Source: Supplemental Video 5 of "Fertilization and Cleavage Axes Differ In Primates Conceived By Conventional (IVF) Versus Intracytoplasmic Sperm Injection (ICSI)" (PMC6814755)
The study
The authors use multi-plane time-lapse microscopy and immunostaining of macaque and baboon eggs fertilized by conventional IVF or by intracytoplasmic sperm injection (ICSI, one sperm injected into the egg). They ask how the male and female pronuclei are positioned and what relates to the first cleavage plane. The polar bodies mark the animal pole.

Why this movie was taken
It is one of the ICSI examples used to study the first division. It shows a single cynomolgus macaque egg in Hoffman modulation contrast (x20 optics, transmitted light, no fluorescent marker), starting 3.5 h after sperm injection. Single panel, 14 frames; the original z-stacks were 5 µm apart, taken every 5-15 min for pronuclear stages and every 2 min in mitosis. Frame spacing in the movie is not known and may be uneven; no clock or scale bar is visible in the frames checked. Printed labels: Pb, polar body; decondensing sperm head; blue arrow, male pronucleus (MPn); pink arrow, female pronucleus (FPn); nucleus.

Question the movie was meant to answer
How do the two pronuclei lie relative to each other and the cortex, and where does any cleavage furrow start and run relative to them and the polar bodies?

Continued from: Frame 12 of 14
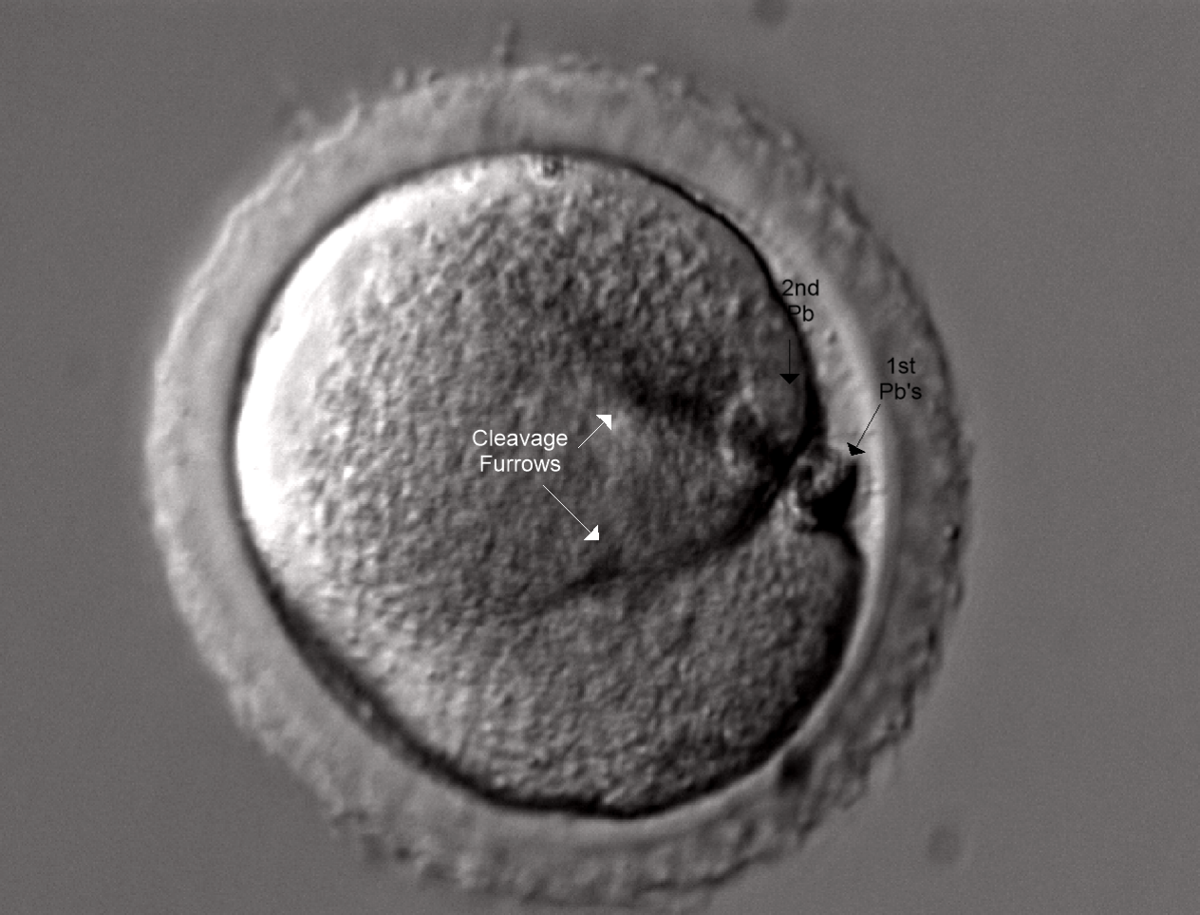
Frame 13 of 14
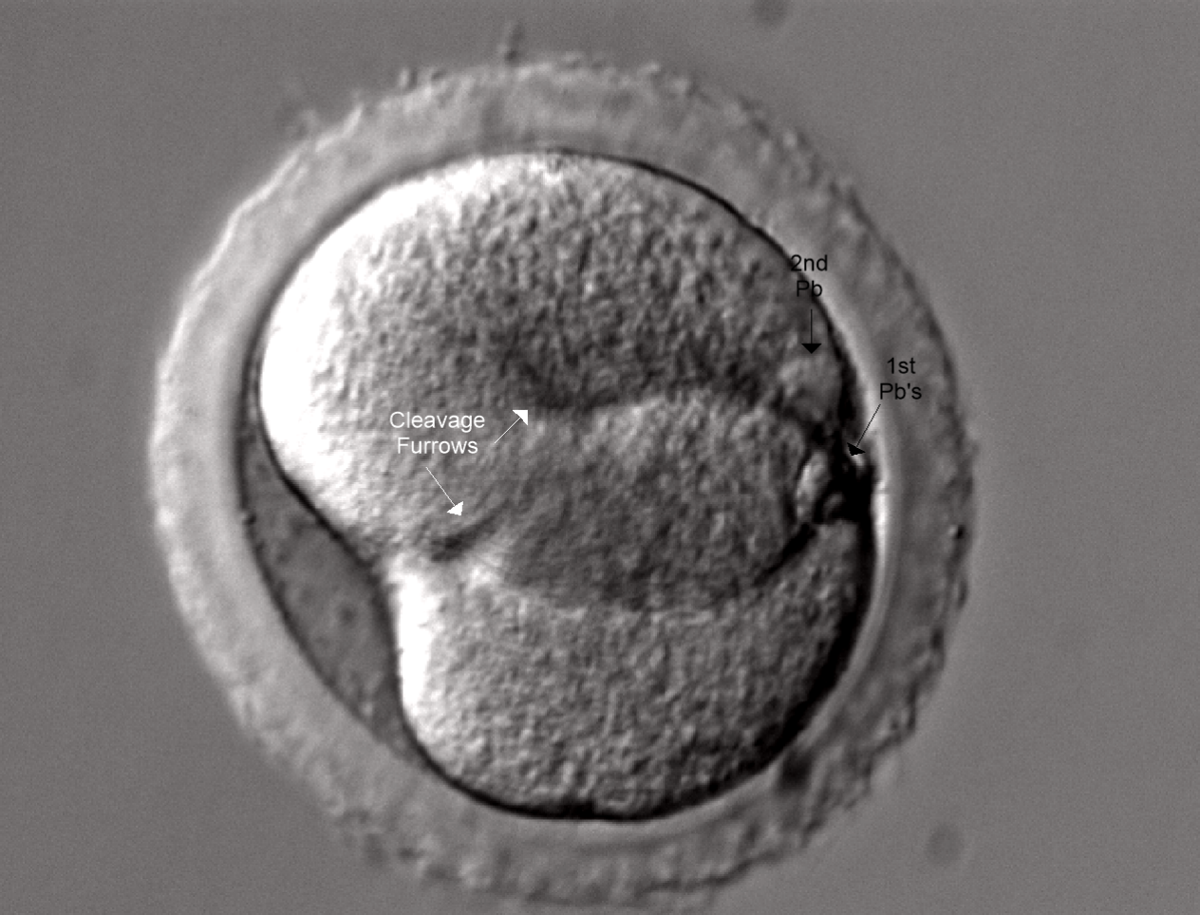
Cytokinesis has now cut across the zygote to the far side. The cortex opposite the furrow's starting point, smooth until now, has folded into a deep cleft, opening a fluid-filled perivitelline pocket. This fits a contractile ring that began on one side and is now closing from the far side too. The line from furrow mouth to far cleft runs at roughly 70° to the egg's original polar body axis, judged from where the second polar body sat before it moved, so the division is nearer equatorial than meridional.

The former wedge has become a lens-shaped region: the two furrow lines spread apart from the mouth and draw together again toward the far cleft, with only a short stretch of border missing. This is what two daughter cells should look like where they overlap along one obliquely viewed cleavage plane, as in the rhesus egg with two similar arcs. A third lobe cut out by a tripolar spindle remains possible, since spindle and chromosomes are unseen, but it is now the less likely reading.

The polar bodies stay at the original furrow mouth: the second lies against the daughter that formed on the old polar body side, and the first polar body pieces lie where the two furrow lines meet.

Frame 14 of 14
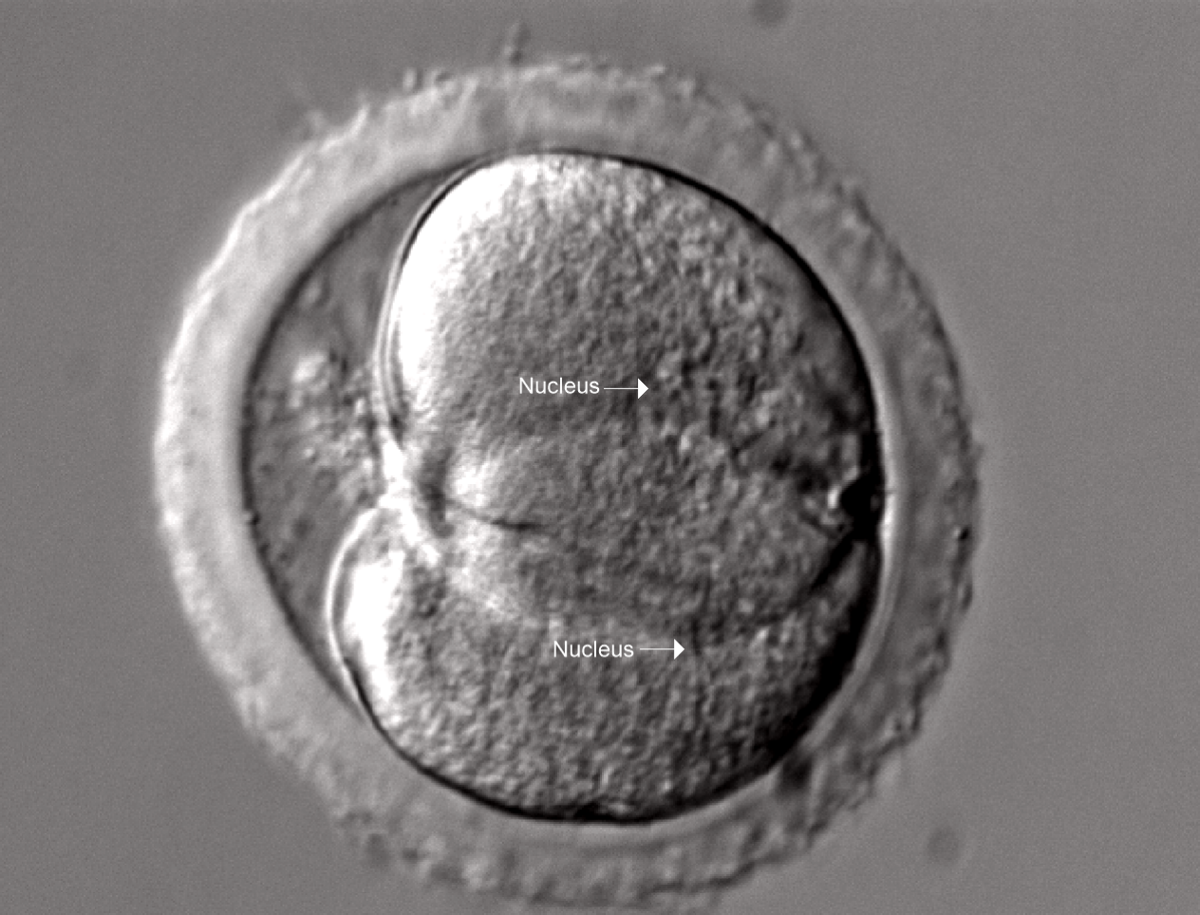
The embryo has left mitosis as two cells: nuclear envelopes have re-formed, with one labelled nucleus in each daughter, though their outlines barely resolve. The nuclei lie about 40% of the original egg diameter apart, on opposite sides of the lens-shaped region between the furrow lines. The nucleus of the daughter farther from the old polar body site lies close beside its furrow line. If that line is simply the other cell's overlapping edge, the nucleus can still be well inside its own cell.

The furrow line on the old polar body side has largely faded, and no third nucleus is labelled. Both fit one oblique division plane whose far edge has gone out of focus or flattened as the cells pressed together. A second furrow that regressed is possible, and a third cell at another depth is not strictly excluded.

The daughter on the old polar body side has drawn almost a fifth of an egg diameter away from the zona, probably through cortical tension, while its sister has bulged outward beside it, so the far cleft is now a tight seam. Granular material in the enlarged pocket could be shed cytoplasmic fragments. The polar body remnants remain at the original furrow mouth, where they were carried, so their final alignment with the division plane does not show that they specified it.

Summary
No clock is visible, so timing beyond the 3.5 h post-injection start is by frame number. In frame 1 the egg was remodelling the injected sperm head. By frame 2 it had a second polar body, showing that meiosis II was complete, and a labelled male pronucleus near the side cortex. By frame 3 the female pronucleus lay beneath the polar bodies, and by frame 4 it had roughly halved its distance to the nearly stationary male. In rhesus zygotes sperm aster microtubules carry the female to the male, and they probably did here, unseen, with dynein a likely motor. The pair then shifted slightly together (frame 6) and came to lie side by side near the cortex (frame 7). The female pronucleus broke down by frame 8 and the male by frame 9; by frame 10 a furrow began in the nearby cortex. It extended inward as two lines (frame 12), which drew together again at a deep cleft in the opposite cortex (frame 13). By frame 14 each of two cells had one labelled nucleus.

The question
The pronuclei became close neighbours off-centre, side by side along the cortex: the male's centre lay about 12% and the female's about 19% of an egg diameter from it (frame 7). Cleavage began in the cortex overlying them, 60-70° from the second polar body (frame 10). Both former pronuclei were within about a quarter of an egg diameter of the furrow's start. In this view it was in line with the female's site and 20-30° around from the male's. One furrow line passed roughly between their former sites, almost at right angles to the axis joining them (frame 12). The division reached the far side at roughly 70° to the original polar body axis, so it was nearer equatorial than meridional (frame 13). The polar bodies moved into the furrow after it had started (frames 10-12), so their final alignment does not show that they specified it. One egg, seen in projection and with the spindle invisible, cannot establish that either pronucleus determines the site.

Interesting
Granules withdrew from the cortex opposite the pronuclei (frames 7-9), leaving a crescent up to about 16% of an egg diameter wide, and partly respread by frame 10. The clearing is definite; microtubule transport toward the pronuclei is a plausible cause, as inferred for the human zygote halo (PMC8620661). Mitochondrial and microtubule dyes, with brief nocodazole or dynein inhibition, would test it.

The polar bodies swept 45-50° into the furrow while the angular corner stayed nearly fixed (frames 10-12). Cortical flow is moderately likely, although they could have been pushed by the bulging cytoplasm. Tracking surface beads alongside live actin and myosin, with and without myosin inhibition, would separate these.

Two furrow lines enclosed a lens-shaped region (frames 12-13), and one largely faded (frame 14). I favour a single cleavage plane tilted to the line of sight, with the two cells overlapping, because the lines converge at both ends, a rhesus egg from the same study shows the same arcs in a two-cell division, and only two nuclei are labelled. A furrow that regressed after a multipolar spindle formed, or extra ingression from separate parental spindles, as seen in some bovine zygotes (PMC8563290), is less likely. Live tubulin, chromatin and membrane imaging through the full depth, then counting nuclei and chromosomes per cell, would decide.

